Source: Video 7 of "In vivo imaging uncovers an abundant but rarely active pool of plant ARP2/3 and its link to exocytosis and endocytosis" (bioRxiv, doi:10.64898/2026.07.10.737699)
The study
The authors film tagged subunits of ARP2/3, which nucleates branched actin filaments, and of its activator WAVE/SCAR in living Arabidopsis thaliana epidermal cells. They track the signals automatically and compare them with markers of the cytoskeleton and membrane trafficking.

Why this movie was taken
It is one of two movies pairing an ARP2/3 subunit with a cytoskeletal marker; the other shows actin. A hypocotyl epidermal cell of a 5-day-old seedling carries GFP-ARPC5 (green, ARP2/3 subunit, UBQ promoter) and mCh-TUA5 (magenta, tubulin, marking microtubules). No drug treatment is mentioned; the genetic background is not given for this movie. Single merged panel, imaged by variable angle epifluorescence microscopy (VAEM), which shows only the thin layer of cytoplasm next to the outer cell wall. Exposure 400 ms; 92 frames, clock (mm:ss) from 00:00 to 00:36, so about 0.4 s per frame. Scale bar 5 µm. Brightness and contrast were adjusted.

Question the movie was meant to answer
How is the GFP-ARPC5 signal arranged relative to cortical microtubules, and how do both behave over time?

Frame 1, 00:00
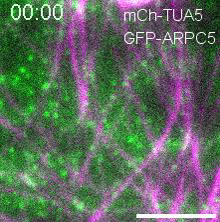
The cortex of this hypocotyl epidermal cell holds two cytoskeletal systems in a thin layer of cytoplasm under the outer wall. Microtubules, marked by mCh-TUA5, lie against the plasma membrane and, in plant cells generally, grow and shrink at their ends while guiding cellulose synthase. ARP2/3, reported by its subunit GFP-ARPC5, is known to nucleate branched actin once WAVE/SCAR activates it. Actin is unlabelled here, so an ARPC5 spot shows where the subunit gathers, not that a filament is forming. The experiment asks whether microtubules organise those sites, and whether the two move or turn over together.

At the start, the microtubules form a sparse, criss-crossing array of single or thinly bundled tracks and much brighter strands, probably bundles. ARPC5 is partly diffuse, consistent with a cytosolic pool, and partly concentrated in puncta about half a micrometre or less across, near the resolution limit. Many of the brightest puncta sit in the gaps between microtubules, while a few patches overlap bundles or crossings. In such a crowded layer, some overlap is expected by chance, so this frame alone cannot establish attachment; whether the puncta persist or travel along the tracks will be more telling.

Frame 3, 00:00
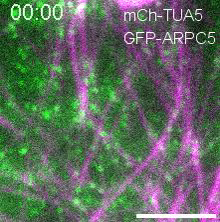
Over about 0.8 s, ARPC5 redistributes much faster than the microtubule array. The main bundles keep their courses and crossings, as expected: plus ends of cortical microtubules grow at about 7 µm per minute in Arabidopsis cotyledon epidermis (PMC5443160), or about 0.1 µm here. The changing faint links near the central crossing are therefore more likely thin filaments shifting or varying in detection than new polymer.

Most ARPC5 puncta cannot be matched from one exposure to the next. The bright cluster in the central gap disperses, while others appear beside the tapering end of a thick bundle and on the central crossing. This could reflect brief assembly and release, or particles carried by moving cytoplasm into and out of the thin layer imaged. At least one bright punctum, in a gap left of that bundle, stays nearly in place throughout, suggesting a tethered subset among mobile ones. It lies clear of any obvious microtubule, so its anchor is probably something else, perhaps membrane or actin.

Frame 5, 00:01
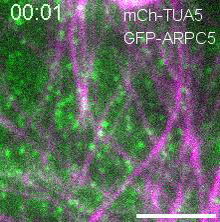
ARPC5 now shows two kinds of behaviour: most puncta still exchange within a second, but some stay in place for several exposures, including on microtubules. Signal remains at the central microtubule crossing and at a spot on the track descending from it, and also overlaps the lower end of the thick bundle. This weakens chance overlap as the whole explanation, though two systems held in the same thin cortex could share positions without binding. Nor is a microtubule required: a punctum in the gap to the right of the crossing persists after appearing, and another far from the bundle holds its position as it dims.

Beside the bundle, a diffuse ARPC5 patch gives way to an arc of spots about 1.5 µm across. It could be signal on an organelle surface; in other plant work, ARP2/3 associates with peroxisomes. Chance alignment of puncta is equally possible from one exposure.

The main microtubules hold their courses, and no spot clearly travels along them.

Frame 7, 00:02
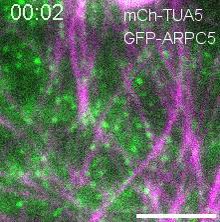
ARPC5 keeps a small set of near-stationary sites while most of its puncta turn over or move, and one thin microtubule begins to shorten. The spot on the track below the central crossing, one beside the crossing and another on the thin microtubule to its right all hold position for about 0.8 s. The spot on the crossing itself lasts one more exposure, then fades while tubulin there stays, so losing this site does not require loss of the track. The thin microtubule to the right, which links the crossing to a long curved one, starts to lose tubulin from the end nearest the curved one while its neighbours hold their courses. That points to depolymerisation rather than a change of focus.

Elsewhere, bright puncta appear within one exposure in gaps between tracks. ARPC5 signal on the thick bundle is replaced by a patch at its lower end, nearly 1 µm away. If this were one object it moved at about 2 µm/s, more like streaming or myosin-driven transport than microtubule growth; separate puncta are equally possible.

The earlier arc breaks into a loose cluster, weakening the idea of a stable coat on an organelle.

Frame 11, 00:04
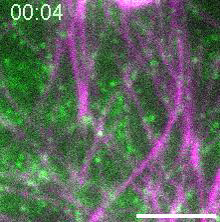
The cell dismantles thin microtubules while ARPC5 holds one comparatively long-lived site. The link between the central crossing and the long curved microtubule shortens toward the crossing, and a second microtubule, passing beneath the curved one, shortens upward; both ends retreat at about 0.5 µm/s. That is faster than the 19 µm/min reported for shrinking plus ends in cotyledon cells (PMC5443160), but directional loss beside unchanged neighbours still fits rapid depolymerisation best.

The ARPC5 patch at the lower end of the thick bundle stays within a few tenths of a micrometre for about 1.6 s, gathering from a loose cluster into a compact bright spot and then dimming, while the bundle end does not visibly move. Rapid streaming would not leave a patch in place this long, so local tethering is more likely; gathering and dimming could mean recruitment and release, or movement within the shallow imaged layer.

At the central crossing, ARPC5 signal returns and brightens, so this place can be occupied repeatedly, though two visits could be chance. Another near-stationary spot, away from clear tracks, carries signal in both channels. It could be an autofluorescent body or tubulin, and bright ARPC5 itself adds a little to the tubulin channel.

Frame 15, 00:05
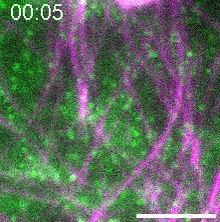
The cell releases ARPC5 from the central crossing just as one of the crossing's arms shrinks back to within about 1 µm of it. The bright spot stays for about 0.4 s, weakens over the next exposure and is then gone. Tubulin at the crossing itself does not fall, so ARPC5 can leave without loss of polymer at its own site. The spot could also have moved out of the imaged layer, and the timing of the arm's retreat may be coincidence. Two other microtubules shorten as well: one that passed beneath the long curved microtubule has now retreated past it, and another is disappearing at the lower left.

At the thick bundle, ARPC5 remains near the lower end for another 1.6 s but loosens and shifts about 0.4 µm to the side facing the crossing. The bundle end barely moves. That fits a nearby anchor, perhaps membrane or actin, better than firm attachment to the tip, though successive puncta could replace one another.

In the lower left cortex, a band stays rich in ARPC5 while its puncta rearrange; it is probably local cytoplasm or an unlabelled structure. Nearby, the suspected autofluorescent body keeps tubulin signal as its ARPC5 signal fades, making a short microtubule segment more likely.

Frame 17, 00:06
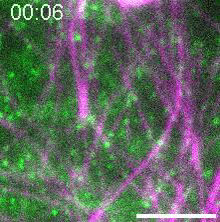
The cell keeps ARPC5 at the lower end of the thick bundle while clearing it from elsewhere in the cortex. The patch condenses into a compact spot on the bundle's side and moves no more than about 0.2 µm. ARPC5 has now occupied this site for about 4 s, which strengthens the case for local tethering, although individual complexes could exchange within it. A second spot now flanks the other side of the tip, so the site may be a wider membrane or actin domain around the bundle end.

At the microtubule fork on the right, ARPC5 persists for one more exposure and then fades while the tracks remain. New puncta appear on the long curved microtubule and between two parallel strands of the upper bundle. Their sudden appearance fits assembly or arrival from deeper cytoplasm, with no visible travel along tubulin. The microtubule retreating above the curved one loses about another 0.4 µm, so shrinkage continues while ARPC5 turns over elsewhere.

The lower-left band breaks into spots and largely loses its ARPC5, making a stable underlying structure less likely than I suggested.

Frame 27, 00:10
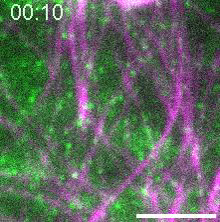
The cell empties and refills ARPC5 sites within seconds while parts of its microtubule array are being lost. The microtubule above the long curved one shortens by about 2 µm in 4 s, and another, just below and beside the curved one, begins to shorten upward. Both retreat steadily while neighbouring tracks stay, as depolymerising ends would. The thick bundle does the opposite: its bright lower end has crept about 0.4 µm further since the start, slow enough for ordinary growth.

ARPC5 remains clustered around that end until about 00:08, overlaps it near 00:09, drops out within an exposure or two and returns as several small spots by 00:10. My single tethered patch is therefore better read as a repeatedly occupied zone, perhaps a membrane or actin domain; brief movement out of the imaged layer remains possible. The central crossing is also reoccupied, for about 1.6 s around 00:07–00:08. This third visit, after one arm was lost, makes a reusable site more likely than chance encounters.

Beside the curved microtubule, ARPC5 builds into a diffuse patch about 2 µm wide, more like passing cytoplasm or an organelle-associated pool than one nucleation site. The lower-left band refills, so this region is recurrently enriched although its puncta keep changing.

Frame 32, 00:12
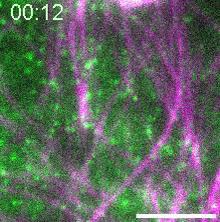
The cell keeps ARPC5 at a few sites beside microtubules while rapidly remodelling it in the gaps. Around the lower end of the thick bundle, ARPC5 goes from flanking spots to one compact patch overlapping the tip, then loosens and sits just beside it. The zone stays occupied for about 2 s with hardly any movement of the bundle end, supporting repeated or continuing local recruitment rather than a fixed particle.

A second site, along the same bundle about 3.5 µm from that end, holds ARPC5 throughout and finally broadens into a small cluster. A nearby membrane or actin anchor could explain this as well as microtubule binding.

The microtubule that has been shrinking since the first seconds now loses its last stretch and ends where it meets the upper end of the thin sloping microtubule. The one beside the lower curved microtubule shortens by a further 1 µm or so. The array is therefore being pruned around the central gap.

The diffuse patch beside the long curved microtubule breaks up within about 0.4 s. A row of puncta then occupies the gap for one exposure, perhaps along unlabelled actin or by chance. Across that track, ARPC5 lasts about a second in another gap, so long residence does not require overlap with a microtubule.

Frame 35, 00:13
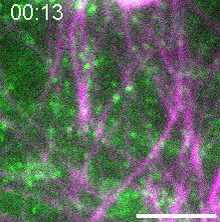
The cell releases ARPC5 from the end of the thick bundle but keeps it higher on the same bundle, so the two sites turn over independently. The compact spot beside the tip is lost within about 0.4 s, leaving only faint signal nearby, while the bundle end hardly moves; loss of tubulin cannot explain this release. The upper site stays occupied, but its cluster splits and re-forms as separate spots, which fits exchange of particles around a local anchor better than one fixed complex.

On the thin, sloping microtubule to the right of this bundle, ARPC5 appears at the upper end, fades, then returns with a second spot about 1 µm away. The upper end is the junction to which the other microtubule has just shrunk back. ARPC5 could be gathering at the remaining end, but the junction may simply be a preferred place, and particles may be passing through the imaged layer.

ARPC5 also accumulates over about a second in the lower-left band and in a roughly 2 µm pool beside the lower part of the long curved microtubule. Such broad rises probably reflect cytoplasm or an organelle-associated pool approaching the membrane. Beside the curved microtubule, a shrinking end keeps retreating toward it, with no ARPC5 seen travelling alongside.

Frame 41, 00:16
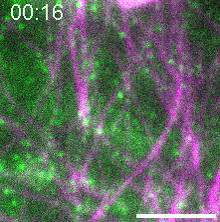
The cell reloads ARPC5 at the lower end of the thick bundle as the upper site on the same bundle weakens, reversing their occupancy and again showing independent turnover. A spot appears at the end near 00:14, drops out for one exposure, then returns and holds for about 0.8 s, with fainter signal on the opposite side. The bundle end barely moves now, having lengthened only about half a micrometre since the start, so repeated capture at a local zone remains more likely than delivery by microtubule growth.

ARPC5 also gathers on the thin sloping microtubule about 1 µm away and stays for over a second. This is the central crossing again, now with one arm missing, so the site survives the loss of that microtubule. At the track's upper end, one spot lasts about a second before another sits roughly 0.6 µm down; this could be a short shift or replacement.

The microtubule beside the curved one finishes shrinking and reaches it near 00:15, while a new strand brightens below the crossing, too quickly for growth alone and so probably partly by moving into the imaged layer. Near the lower-left band, a tubulin-positive spot gains ARPC5 for about a second and then largely loses it, which favours a microtubule segment over autofluorescence.

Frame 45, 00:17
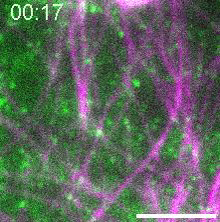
The cell keeps ARPC5 at the central crossing while releasing it from the thick bundle's end about 1 µm away. At the bundle's end, ARPC5 spans the tip for an exposure, then shrinks to small spots and is nearly gone within about 1.6 s, with no clear retreat of the bundle. The spot at the crossing, on the thin sloping microtubule, stays put and finally brightens, giving it nearly 3 s of residence, the longest visit there so far. Such close sites behaving differently point to local capture and release rather than one shared domain or a general focus shift. Tubulin continues below the spot along the sloping microtubule.

Two other puncta also persist: one beside a microtubule, another in the gap next to the upper bundle. Tethering therefore does not require microtubule overlap.

At the right-hand fork, tubulin starts to disappear from the lower branch and the loss moves upward, so another microtubule is now shortening.

Elsewhere, a cluster beside the sloping microtubule largely disappears within 0.4 s, and the lower-left band disperses again, consistent with brief assembly or moving cytoplasm.

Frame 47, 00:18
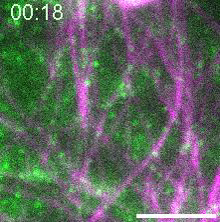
The cell sends a burst of ARPC5 into the lower-left cortex and reshapes it within 0.8 s. The recurrent band goes from scattered puncta to a bright, lobed pool in one exposure; by the next its upper part has faded and a strip about 2 µm long remains along its lower side. Nucleation sites assembling in place would be less likely to shift so broadly and fast, so this is probably streaming cytoplasm or an organelle-associated pool passing through the imaged layer.

ARPC5 largely leaves the central crossing, after about 3 s, while the sloping track through it stays. Its microtubule-associated sites thus have finite occupancy, and this one does not end with polymer loss. The bundle end remains nearly empty, but the bundle's upper flank regains a compact spot. ARPC5 also leaves the right-hand fork as a spot appears about 2.5 µm down the curved microtubule; separate recruitment is likelier than travel, which would need about 6 µm/s.

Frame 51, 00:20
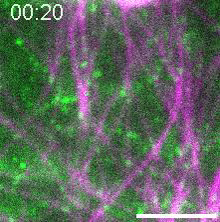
The cell disperses the ARPC5 strip in the lower-left cortex and captures ARPC5 again at the thick bundle's end. The strip splits into separate patches within 0.4 s and is mostly diffuse by the next exposure, supporting a passing pool over a fixed nucleation structure. ARPC5 meanwhile returns to the bundle's tip, shifts to its side and ends as a compact spot, with little movement of the bundle, so this zone is being reused. Tubulin in the lower shaft begins to dim, however, and at the right-hand fork a microtubule keeps shortening upward.

Higher up, two neighbouring puncta differ. One, between the bundle's strands, holds still for over a second; the other, in the adjacent gap, persists but shifts about 0.6 µm parallel to the bundle. If it is one particle, its roughly 0.4 µm/s exceeds usual microtubule growth and could reflect actin-linked motion or cytoplasmic drift; replacement remains possible.

ARPC5 leaves the curved microtubule within 0.4 s, leaving the track intact. A cluster over 1 µm wide appears left of the bundle in the last exposure, too briefly to separate assembly from arrival.

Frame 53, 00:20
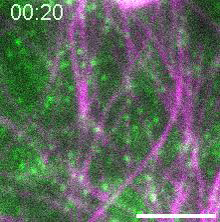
The cell lets ARPC5 go from the cluster left of the thick bundle and from the bundle's end, while recruiting or admitting it elsewhere. The cluster separates into spots within 0.4 s and leaves only a small remnant by 0.8 s. This loss in place, without clear displacement, fits brief assembly and release, though particles leaving the imaged layer would look similar.

The spot at the bundle's end disappears within one exposure and leaves only faint signal, while the tip stays put. About 1 µm away, ARPC5 reappears at the central crossing, where it earlier stayed for 3 s, so this site is used yet again. At the upper end of the sloping track, one spot gives way to two and then fades.

In the lower-left band, one bright punctum becomes a loose cluster, and the pool beside the curved microtubule refills, with no matching microtubule change. Several puncta now lie along the upper bundle, so the drift of about 0.4 µm/s I proposed cannot be followed reliably.

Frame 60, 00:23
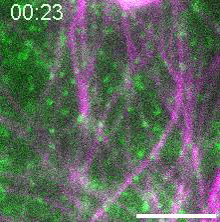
The cell takes apart a strand at the right-hand fork and thins the thick bundle while it goes on capturing ARPC5. At the fork, the continuous strand into the lower branch breaks at its bend as a microtubule shortens upward, leaving a bright stub below. ARPC5 lingers here for about 2 s, including at the stub's exposed upper end, then fades. The timing could mean that ARPC5 gathers at exposed ends, but this fork also held ARPC5 before the strand was lost, so coincidence remains likely.

The thick bundle's shaft dims by roughly a tenth near 00:21, as if one member were lost. ARPC5 first overlaps or flanks the lower shaft, fades, then condenses into a compact spot beside the bundle's end. This is another reuse of the zone; the shifting positions suggest a surrounding membrane or actin domain more than binding to one microtubule end.

In the lower-left band, scattered puncta brighten into a lobed cluster, become diffuse, then reappear as a short row that is gone within about 0.4 s. That fits cytoplasm or an organelle-associated pool moving through the imaged layer, although rapid assembly and release remain possible. A punctum in the gap left of the curved microtubule holds still for about 0.8 s, so brief residence needs no microtubule contact.

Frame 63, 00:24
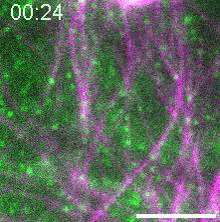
The cell keeps ARPC5 at the thick bundle's end but shifts where it sits. The spot beside the tip broadens and gains a neighbour below it, then within about 0.4 s most of the signal overlaps the lower shaft and leaves only faint spots beneath. Faint tubulin also becomes visible up to about half a micrometre beyond the bright end. Growth over the 1.2 s would have to be at least three times the plus-end rate measured in cotyledon cells (PMC5443160), so this is more likely a thin extension coming into view. What I called the tip is therefore probably where the bundle thins, so ARPC5 just beyond it may still lie beside polymer.

In the gap to the left, one ARPC5 punctum stays within about 0.4 µm for some 1.2 s while its neighbours change, again suggesting tethering by membrane or actin without an obvious microtubule.

The lower-left band refills into a broad cluster, then drops to two puncta and a diffuse patch within 0.4 s. Its tubulin background hardly changes, still favouring a passing pool, though rapid assembly and release is possible.

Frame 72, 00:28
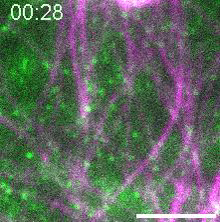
The cell reloads ARPC5 at the thick bundle's end as two adjacent spots, showing that this zone can hold more than one site. After fainter signal around 00:26, one spot settles on the bundle's side and another beside where it thins, under 1 µm apart. Both last about 1.5 s; then the lower one fades while the side spot remains. The bundle hardly moves, and faint tubulin again extends past its bright end, supporting my correction that this is not the true tip.

In the gap to the left, ARPC5 holds one place for about 2 s, at times as two puncta roughly 0.4 µm apart, then disappears. Tethering without an obvious microtubule, perhaps by membrane or actin, is again likely.

Near a thin microtubule farther left, ARPC5 forms a streak almost 1 µm long. It could be particles moving during the exposure, but similar elongated signal there about 0.8 s earlier makes a short row of puncta more likely.

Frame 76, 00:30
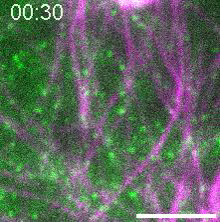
The cell lets the compact ARPC5 spot go from the thick bundle's side but keeps weaker signal where the bundle thins. The bright spot is gone within one exposure, while fainter, shifting patches remain around the bundle's end for about 1.6 s. This again looks like exchange within a local zone, with little movement of the bundle end. Higher up, a new spot appears between the bundle's strands in the last exposure, and tubulin there begins to dim, so the upper bundle is probably losing a member as its lower shaft did earlier.

In the gap left of the microtubules, ARPC5 changes from a loose cluster to one bright spot and then two, all within about half a micrometre. That confinement favours local regrouping, perhaps on membrane or actin, over streaming. The pool beside the curved microtubule also shrinks in place to a compact spot, so part of it may be anchored, which weakens my reading of it as only passing cytoplasm.

The thin sloping microtubule still runs on below the central crossing at about its earlier brightness, so the loss of the crossing's other arm was local to that microtubule.

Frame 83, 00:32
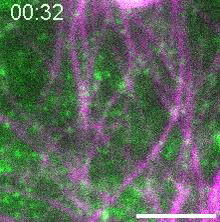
The cell clears ARPC5 from where the thick bundle thins and briefly concentrates it about 2 µm higher, where the bundle's strands merge. ARPC5 first dots the lower shaft, gathers there into a short bright row, then forms one compact spot at the merge that largely fades within 0.4 s. Tubulin at the merge hardly changes over these seconds, so exchange at local sites remains likelier than microtubule-driven delivery, although the strands above have dimmed. Just beside the bundle, a punctum in the gap holds still for about 0.8 s and gains a neighbour.

The microtubule that shrank back to the sloping one's upper end now shows slightly more tubulin at and just beyond that end, perhaps slow regrowth.

The compact spot beside the curved microtubule does not last: it gives way to a cluster and then a patch over 1 µm wide. This weakens my suggestion of a stable anchor, although the area is clearly reused. Across that track, ARPC5 keeps occupying a small gap enclosed by microtubules, twice outlining a loose ring. That could be an organelle surface or chance spacing of puncta.

The lower-left band brightens, then becomes diffuse and mostly fades over about 2 s while nearby tubulin persists, as a passing pool would.

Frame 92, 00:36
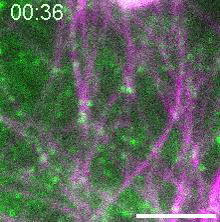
The cell again loads ARPC5 near the ends of two tracks, ending the movie with reused sites on a partly dismantled microtubule array. At the thick bundle, ARPC5 spreads from the merge along the shaft, then becomes a spot near the bright end by 00:35. That spot is still there about 1.2 s later, with a second roughly 1 µm above it. ARPC5 at the lower end of the next microtubule to the right fades around 00:34 and returns by 00:36. This end was left when that microtubule shrank back to the sloping track, and its tubulin has been brightening, perhaps as it regrows.

In the central gap, a diffuse patch gives way to scattered puncta. One spot on the curved microtubule lasts about 0.8 s before fading, with the track intact. The lower-left puncta also exchange.

Over 36 s, the main tracks persist but several thin microtubules shorten or vanish, and ARPC5 turns over within seconds with no convincing travel along tubulin. ARPC5 spots nevertheless lie on microtubules about 35% of the time, against about 20% expected when the same spots are shifted at random. Microtubules, or something aligned with them, therefore mark preferred places for brief ARPC5 capture, without being required for it.

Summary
The cell cortex combines a rapidly exchanging ARP2/3 pool with a microtubule array that is itself being remodelled. ARPC5 is partly diffuse and partly in puncta, most of which last less than a second. A minority stay near one place for about 1–5 s, on and off microtubules. From about 00:02, ARPC5 occupies a zone at the thick bundle's lower end, drops out near 00:09, then returns repeatedly through 00:36. The central crossing, on the thin sloping microtubule, is used again and again: around 00:02, 00:04, 00:07–00:08, for nearly 3 s to 00:18, and at 00:20. In the lower-left cortex ARPC5 surges and disperses, probably with moving cytoplasm or an organelle-associated pool.

The main tracks keep their courses, but at least five microtubules shorten by 2–5.5 µm at about 0.3–0.55 µm/s: the crossing's right arm (to 00:05), one at the lower left (to about 00:09), one passing beneath the curved microtubule (to about 00:12), one beside the curved microtubule (to 00:15) and one at the right fork (about 00:15–00:26). The thick bundle's bright end lengthens by about 0.6 µm until 00:14, and its shaft dims from about 00:18 on. Actin and WAVE/SCAR are unlabelled, so nucleation itself is not shown.

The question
The movie answers in good part. ARPC5 spots lie on microtubules more than chance predicts: about 35% do, against 20% for shifted positions, and still 28% against 20% after steady signal is removed. The excess fades within about half a micrometre and remains when the thick bundle is left out. The same test gives a similar excess for actin in the companion movie. Fixed leaf cells also showed non-random ARP2/3 overlap with microtubules (PMC3709099).

The association is partial and brief. Most spots lie in gaps, none convincingly travels along a track, and spots leave while polymer at their site remains (crossing, 00:05 and 00:18). The overlap could be direct, or come through membrane, organelles or actin that follow microtubules; one cell cannot separate these.

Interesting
1. ARPC5 reuses the bundle's lower shaft and end in over a third of frames, more than shuffled positions reach. The crossing's excess is marginal, and a spot just beside the upper bundle is reused as much. Preference for ends or crossings is therefore unproven. Compare visit rates at mapped ends and crossings in many cells, with actin and WAVE/SCAR markers.

2. Clean, directional shrinkage of single microtubules beside unchanged neighbours is high-confidence depolymerisation. ARPC5 sat at the junction where one stopped (00:12) and at the fork as another passed (00:21), but across five retreats it showed no consistent rise or fall. Mark ends with EB1 and compare microtubule shrinkage in arpc5 mutants.

3. The lower-left band refills with broad ARPC5 pools, and loose rings appear around 00:32. In leaf cells much ARP2/3 sits on organelles and appears inactive (PMC3709099). Recurrence is clear, identity speculative. Image peroxisome and membrane markers, with free fluorescent protein as a cytoplasm control.

